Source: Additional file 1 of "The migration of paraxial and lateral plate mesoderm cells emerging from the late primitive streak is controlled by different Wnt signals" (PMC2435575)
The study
The authors label cells of the late primitive streak in cultured chick embryos, follow them by long-term time-lapse microscopy, and test whether Wnt signalling influences how they move.

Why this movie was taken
It is the untreated reference for experiments in which Wnt-expressing cell pellets are grafted into the streak; no pellet is present here. A whole embryo, cultured on agarose-albumin (EC culture), had two vital dyes injected into the primitive streak: DiI (shown red) in the anterior streak and DiO (shown green to yellow-green) in the posterior streak. The dyes mark the cells at the injection sites and report position, not gene expression. Single panel: pseudo-coloured dye signals over a greyscale view of the embryo, with the anterior label above the posterior one, so the head end is towards the top. By the methods, images were taken every 6 min for 20 h. The exact stage of this embryo is not given (cultured embryos were about HH7 to HH10). No clock or scale bar.

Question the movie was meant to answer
Where do cells labelled at the two positions along the streak go over time, and how do their movements compare?

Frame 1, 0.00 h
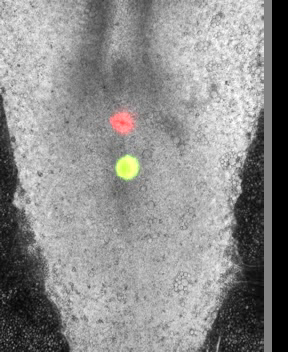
The caudal half of a chick embryo is still gastrulating while its head end has begun to form the neural axis. Paired dense bands, probably the neural folds, flank a paler midline and converge on a dense midline region that is probably Hensen's node. Behind it the primitive streak runs tailward as a faint dense line within the translucent area pellucida, bordered by the yolk-rich, opaque area opaca.

In the streak, epiblast cells lose their epithelial contacts, ingress and crawl away between epiblast and endoderm as mesoderm. From other fate maps at these stages, anterior streak cells mostly supply paraxial mesoderm (somites), and more posterior ones lateral plate and extraembryonic mesoderm. Meanwhile the node and streak regress tailward as the axis lengthens. Wnts have been proposed to influence the routes of these cells; this pellet-free embryo gives the normal pattern.

At the start, both populations are compact midline patches: DiI just behind the presumed node, DiO a short way farther back, with unlabelled streak continuing beyond it. No labelled stream leads sideways, so migration from the labelled sites has not visibly begun. The DiI patch's slightly ragged margin may be loosening cells or just dye spread. Later displacement will combine active crawling with carriage by the deforming tissue.

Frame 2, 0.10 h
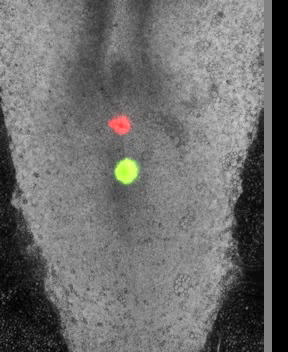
Six minutes in, both labelled populations are still compact groups in the midline streak, and neither has sent a stream of cells sideways. The DiO patch sits slightly farther tailward. The DiI patch and the presumed node have moved about half as far in the same direction, tissue near the tail has also shifted tailward, and yolky cells far out beside the neural axis have not. This gradient is what regression and axis lengthening would produce, whereas drift of the whole embryo would shift everything equally. One interval is still too short to exclude a little settling.

The DiI patch looks smaller and its fuzzy anterior fringe has gone, but the whole field also dimmed, so a focus or exposure change is likelier than cells leaving. That weakens the earlier suggestion that the ragged margin was loosening cells. Ingression may well be under way beneath the surface, but mesoderm cells would have crawled too little in six minutes to alter the outline of either population clearly.

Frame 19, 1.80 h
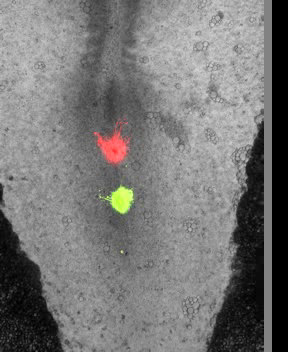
Cells are now leaving both labelled sites while the streak itself regresses. The presumed node and both patches have moved tailward, DiO slightly farther than DiI, at about one somite length per hour. Yolky cells beside the neural axis have barely moved and those near the tail were carried back, a gradient that fits axis elongation. The flanks of the area pellucida also widen, more on one side, so outward displacement alone does not prove crawling.

DiI cells trail to that side in an oblique arm. Thin DiI strands also run headward, but their tips remain at the original injection site, and a fine DiO thread has left a speck at its own site. They may be cells left behind or dye anchored to something that does not regress, rather than cells crawling forward. DiO cells emerge from about 0.4 h and lead off more directly sideways, mainly on one flank, probably by migration plus carriage. The different angles fit the known paraxial versus lateral fates, though few cells have left. Both cores stay compact in the streak.

Farther forward, the first somite boundaries appear beside the midline as the neural folds draw together.

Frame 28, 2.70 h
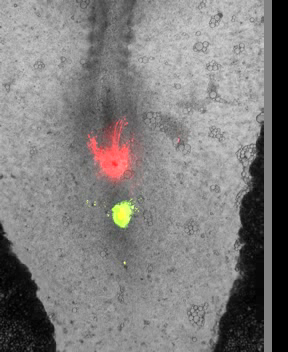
The streak keeps regressing, and labelled cells now separate from it on both sides. The DiI and DiO cores move tailward by nearly equal amounts, so the streak between them is being carried back with little further stretching. The oblique DiI arm shifts outward, but the tissue beside it shifts outward by about as much, so the widening flank can explain this without active crawling. The headward DiI strands lengthen as the core withdraws, from tips still fixed at the injection site; they may be left-behind cells or anchored dye.

DiO cells on the first flank have detached and spread farther outward. They lag behind the retreating core and gain somewhat more sideways distance than the tissue around them, so crawling probably adds to carriage. A second group now emerges on the opposite flank, so the earlier one-sidedness was probably a matter of timing or dye placement. The wider DiI halo appears abruptly and is probably exposure.

Farther forward, dense somite blocks beside the neural axis become more distinct on both sides; the bands I called neural folds likely include this paraxial mesoderm.

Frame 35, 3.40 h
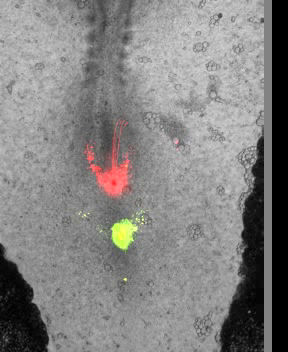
Regression speeds up and draws the DiI population into a trailing U, while DiO cells keep dispersing outward. Both cores travel tailward almost equally, at nearly twice their earlier speed, now about 1.7 somite lengths per hour. A small DiO-labelled spot farther back moves less, suggesting that the caudal streak between them is shortening, perhaps as regression compresses or uses it up.

DiI cells now trail on both flanks of the core. The first arm gains only a fraction of a somite width sideways and bends to run along the axis, so deposition by the retreating streak explains most of its shape. This fits a presomitic (paraxial) fate. The thin inner strands keep lengthening from tips fixed at the DiI injection site, although paraxial tissue at that level has begun to shift tailward, and a DiO speck stays at the DiO site. Both look like dye or cells anchored to something stationary rather than a migrating population.

The detached DiO cells move outward farther than the tissue around them. On the opposite flank, DiO cells move outward while nearby tissue shifts slightly toward the midline. This excess on both flanks is consistent with active mesenchymal migration in the mesoderm layer.

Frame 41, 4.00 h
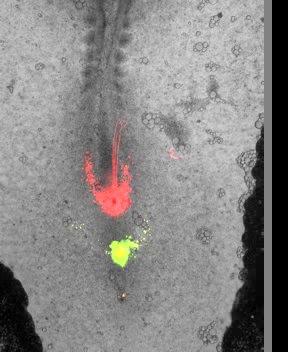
Regression stays fast, but tissue flanking the axis moves at graded speeds. Both cores travel tailward together with their spacing unchanged, so this stretch of streak is moving almost as a unit. The caudal DiO spot now nearly keeps pace, so shortening behind the DiO core is slight here.

The DiI arms lengthen as the core withdraws, but their headward ends also drift tailward at roughly half its speed. This corrects my simple picture of cells being set down in place: presumptive presomitic cells fall behind in tissue that is itself still elongating. The inner strands' tips do not share this drift, so they do not lie in the moving paraxial tissue, which supports anchored dye.

Detached DiO cells keep moving outward as well as tailward on both flanks. On the first flank they now travel at about the pace of the tissue around them, so carriage may be enough. On the second they still outpace it, and they connect to the core through a broad shoulder at its front edge, suggesting continuing exit and some motility there.

Farther forward, somites look sharper and the neural folds closer together.

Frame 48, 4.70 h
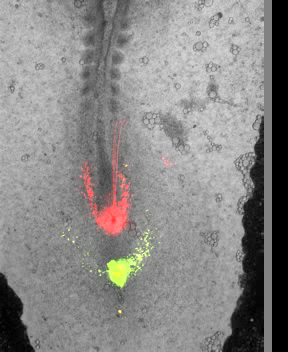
A second wave of DiO cells leaves the posterior streak, so this site is exporting mesoderm continuously rather than in one burst. On the first flank a sparse chain now bridges the gap between the core and the earlier emigrants, which keep moving outward and tailward. On the second, the shoulder breaks up into a broad stream of separate cells. Beside this stream, a yolky cluster, probably in the endoderm layer, shifts tailward and toward the midline while the DiO cells spread outward, strengthening the case for active migration.

DiI cells still trail close to the axis and gain almost no sideways distance. Their arms lie roughly in line with the somite columns, where another pair has become distinct at the caudal end; the arms remain in unsegmented tissue, fitting a presomitic fate. Both cores regress together, while the caudal DiO spot lags slightly, so modest shortening behind the DiO core resumes. DiO-like specks in one DiI arm come and go with signal brightness, so they do not show mixing.

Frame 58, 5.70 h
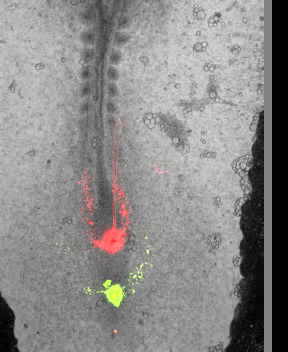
The posterior streak keeps exporting mesoderm, but this wave looks uneven between flanks. On the second flank the DiO shoulder thins and opens into a gap, leaving the stream nearly detached from the core; on the first, cells form a short lateral chain still joined to it. Fewer labelled cells at the second exit site may mean a lull or local depletion of label. Distant emigrants look fainter mainly because brightness flickers.

Most emigrant displacement is now tailward. First-flank leaders gain modest outward distance, but the tissue around them shifts by about the same amount, so they are probably being carried. The yolky cluster they pass stays put while that tissue moves, so passing it does not demonstrate crawling. The second-flank stream gains little sideways.

Both cores regress nearly together, somewhat more slowly than before. DiI arms lengthen beside the axis, their headward ends again moving at about half core speed. The fixed inner-strand tips now lie just behind the newest somites, still at the original injection level, as expected of anchored dye rather than paraxial cells. Farther forward, the neural folds have drawn closer.

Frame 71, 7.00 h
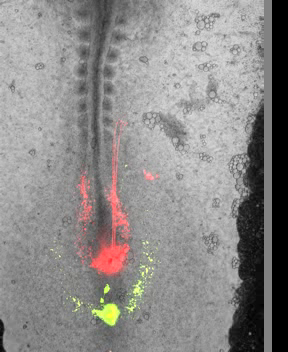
The streak keeps regressing, now at about its starting pace, and its two sites still shed mesoderm differently. Both cores and the caudal DiO spot travel tailward almost equally, but a DiO group at the front of its core detaches and stops completely at about 6.2 h, so the DiI core closes on it. Midline tissue both ahead and behind keeps moving, so this group has probably stuck to something stationary, perhaps the vitelline membrane, though cells held in another layer are possible.

On the first flank, the DiO chain spreads outward a little farther than the tissue around it and loosens from the core. The second-flank stream lengthens beside the axis, its caudal end near the core while its headward end lags, so it too is partly left behind, farther laterally than DiI. The DiI arms lengthen, but their headward ends now hardly move.

Another somite forms caudally, clearest on the second flank, as the neural folds narrow. The axis shifts sideways, yet the inner DiI strands' tips stay fixed, now lateral to the somites. The axis moving past them supports anchored dye.

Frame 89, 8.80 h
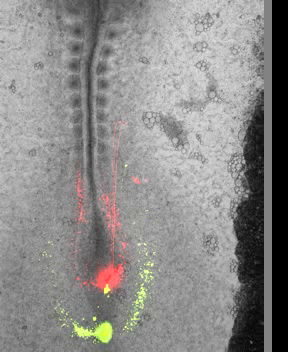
Regression slows to about 0.6 somite lengths per hour, both cores keeping pace, while the posterior streak resumes exporting mesoderm on the first flank. A dense DiO arm grows out from the core there, and cells ahead of it scatter outward. The surrounding tissue moves outward most of that distance too, so carriage dominates, with a modest excess that may be active migration. The second-flank stream mainly lengthens: its headward end holds still while its caudal end follows the core.

The detached DiO group stays fixed until the DiI core reaches it, joined at first by a thin thread to a speck that does move. Dye being drawn out from a stuck point would look like this, as in the inner DiI strands. The second-flank DiI arm shifts with the axis across those unmoving strands, so only the arms report paraxial movement.

One or two more somite pairs form. Somites edge headward as the cores retreat, lengthening the axis, and segmentation approaches the DiI arms' nearly stationary headward ends.

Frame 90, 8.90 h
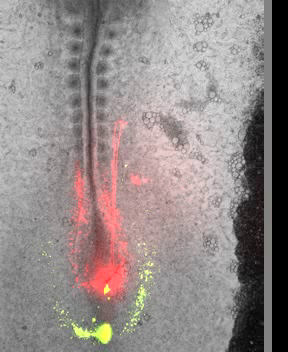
The embryo changed almost nothing in these six minutes: the streak regressed only very slightly, the DiO emigrants on both flanks kept their pattern, and no new somite formed. The DiI population looks suddenly larger because its signal was brightened. A haze also appears over unlabelled lateral tissue, while DiO is nearly unchanged, so neither a burst of ingression nor rapid spreading is needed to explain it.

The brighter signal does reveal dim DiI cells that were probably already there. Both arms now appear fuller and reach farther headward beside the axis, so I probably placed their headward ends too far caudally, and segmentation is closer to the labelled presomitic cells than I thought. The first-flank arm also joins the core more continuously, fitting steady shedding from the anterior streak. Dimmer cells may have inherited less dye or diluted it by dividing. The faint midline tint matches the general haze, so it is not good evidence for neural descendants.

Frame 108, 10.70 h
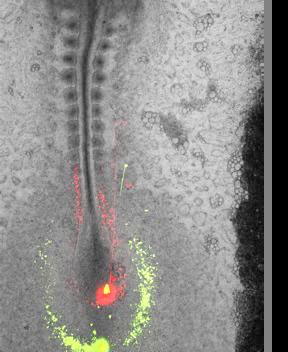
The streak keeps regressing, with both cores moving tailward almost equally, and its two mesoderm populations remain separate: DiO cells form lateral arcs on both flanks, outside the DiI arms beside the axis. This nesting fits lateral plate and paraxial fates, respectively. DiO cells look abruptly more numerous near 10.4 h because their signal brightens, while gradual DiI dimming makes its core and arms seem depleted.

The brighter label still leaves a gap between the second-flank stream and its core, so that gap reflects few labelled cells leaving there. On the first flank, a continuous DiO chain shifts outward more than the axis does, again suggesting active migration.

The DiO group stays fixed while the DiI core slides past it, and the inner DiI strands' tips do not move, strengthening the stuck-material explanation.

At least one more somite pair forms as somites edge headward, bringing segmentation close to the first-flank DiI arm, whose cells barely move along the axis.

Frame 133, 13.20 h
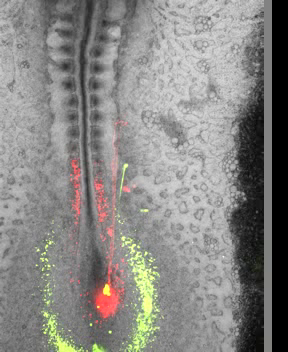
The embryo is now building mesodermal structures headward while regression continues tailward, much more slowly. About two more somite pairs become distinct, and somites edge headward. The first-flank DiI arm's front end moves headward by about the same amount, so these cells now travel with the paraxial column, no longer nearly stationary as I described. On the opposite flank, largely unlabelled at this level, new somite clefts lie level with the front of that arm. Its leading cells are therefore probably entering the newest somites, although the dense label obscures their own borders.

The DiI core moves tailward modestly, and the DiO core largely leaves the field, limiting comparison. The DiO arcs stay outside the DiI arms but spread little farther outward. The second-flank arc's front cells shift a fraction of a somite length toward the axis and hardly headward, much as the tissue beside them does, so they are probably carried as the flank narrows. The arc's fuller look is partly signal brightness.

Pale, scalloped spaces open beside the somites, probably coelom or early vessels. The mottled network in lateral area pellucida extends caudally, perhaps a forming vascular plexus.

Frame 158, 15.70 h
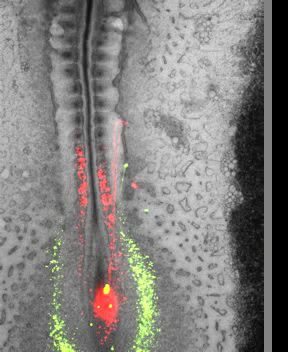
The paraxial mesoderm labelled from the anterior streak is now segmenting. The DiI arms travel headward with the somites, staying just behind the last clearly unlabelled pair on the first flank, while their cells gather into blocks spaced like somites. Clefts line up across the two flanks at the front blocks, so some first-flank DiI cells already lie in formed somites; farther back the borders are fainter. About two boundaries have formed in 2.5 h, close to the roughly 90 min per somite known for chick (PMC11025740).

The axis keeps extending tailward: the dense node region closes on the DiI core, a small midline DiO spot moves tailward, and the DiO core leaves the field by 14.4 h. The DiI core itself barely moves, although DiI cells now trail behind it. I treated this core as moving with the streak; it may now be partly stuck or sheared from tissue still regressing.

The DiO arcs draw closer together and to the axis, the first moving inward with the tissue around it, fitting convergence of the flanks rather than further outward migration. The scalloped spaces and mottled network extend caudally, and the neural folds sharpen ahead of the node.

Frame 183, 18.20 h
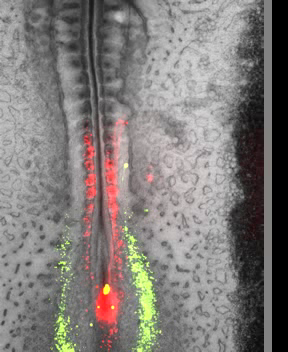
Segmentation has spread through the DiI-labelled paraxial columns. DiI cells on the first flank form about five blocks with sharp clefts, aligned and spaced like the unlabelled somites ahead. Somites on the second flank lie directly opposite, though stationary DiI strands partly overlie them. All travel headward together, so anterior-streak descendants are very probably inside paired somites. One or two new boundaries have formed in 2.5 h, so most of these blocks were already present or forming at my previous note. Behind the blocks, looser DiI cells probably remain presomitic.

The axis still extends tailward. The DiI core and its DiO specks stay put while DiI cells trail farther behind them; the dense region ahead has given way to extended neural groove. The node has probably passed the core, favouring stuck material over slowed regression.

The DiO arcs remain outside the paraxial columns. Their separation narrows as the first-flank arc shifts inward with the axis and with the tissue around it, fitting continued flank convergence.

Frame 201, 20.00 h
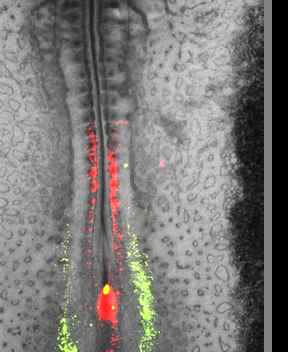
The axis keeps lengthening while its anterior-streak mesoderm moves headward as segmented tissue. DiI blocks shift together without mixing noticeably, and clefts on the second flank line up with those on the first, so the labelled somites are paired there too, despite the overlying stuck dye. About one more pair rounds up at the caudal end of the segmented column, as expected in 1.8 h; the sparser DiI mostly reflects dimming.

The neural folds approach each other farther tailward, narrowing the groove ahead of the DiI core. The axis and the DiI cells trailing behind that core shift sideways, yet the core stays put, strengthening the stuck-material explanation. The first-flank DiO arc moves with the axis while the second barely shifts, so the flanks still converge slightly.

By the end, anterior-streak cells occupy paraxial columns and posterior-streak cells lie lateral to them. Early outward dispersal, part migration and part carriage, followed by tissue extension and convergence, probably produced this nesting; lateral plate fate remains inferred from position.

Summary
The primitive streak feeds mesoderm into the embryo while retreating tailward, so a cell's exit level and later tissue movement together set its position. At 0 h both labels were compact midline patches. By 1.8 h cells were leaving both sites as the streak regressed and the flanks widened. Regression ran at about one somite length per hour, nearly doubled between about 2.7 and 4.7 h, then slowed steadily. DiI cells trailed close to the axis, forming a U by 3.4 h and two long arms by 7.0 h. DiO cells spread outward in uneven waves. They outpaced the surrounding tissue most clearly before about 4 h, suggesting active migration; later they moved largely with it. By 10.7 h DiO arcs lay outside the DiI arms.

The first somite boundaries appeared by 1.8 h and later ones formed progressively tailward, roughly one every 80 min, as the neural folds drew together. From about 13 h the front of the first-flank DiI arm travelled headward with the somites. DiI cells lay in somite-spaced blocks by 15.7 h and in clear paired blocks by 18.2 to 20.0 h. The DiO arcs converged toward the axis as the flanks narrowed. The DiO core left the field by 14.4 h.

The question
The movie answers this clearly for position and partly for mechanism. Anterior-streak cells stayed near the midline, formed columns on both sides of the axis, and very probably entered somites (3.4, 7.0, 10.7, 15.7, 18.2 and 20.0 h). Posterior-streak cells left at a wider angle, travelled farther sideways and stayed lateral to those columns (3.4 to 10.7 h), then shifted inward with the tissue by 20.0 h. Their lateral plate fate is inferred from position. Trails cannot fully separate crawling from carriage: the flanks themselves moved outward early, and the yolky cluster that DiO cells passed stayed still while tissue flowed by. Earlier work likewise found mesoderm moving largely with its matrix at segmentation stages (PMC3394114). Dye brightness flickers, some label is stuck, and the DiO core leaves view. One embryo shows one normal pattern, without testing Wnt.

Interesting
1. The posterior streak exported DiO cells unevenly: the first flank led at 1.8 h, but the second-flank arc was denser by 10.7 h. Off-centre labelling is likeliest; a true left-right difference is possible (low confidence). Centred labelling in many embryos, with counts per flank, would test this.

2. The DiO arcs stopped widening and converged after about 13 h, when first-flank DiO cells moved inward by the same amount as the tissue around them. Outward migration may therefore give way to tissue convergence. I am fairly sure of the inward shift, less of its cause. Tracking DiO cells against labelled epiblast, endoderm and matrix would separate crawling from carriage.

3. Some label never moved with the embryo. The headward DiI strands and a DiO thread kept their tips at the two injection sites for 20 h, a detached DiO group stopped at about 6.2 h, and the DiI core stalled by about 14 h while the axis slid past. Dye or debris stuck to the vitelline membrane is likely (high confidence for the thread tips, moderate for the core). The DiI cells trailing behind the core could descend from progenitors still regressing with the streak or tail bud (low confidence). Sectioning the core, or photoconverting single streak cells, would distinguish these.

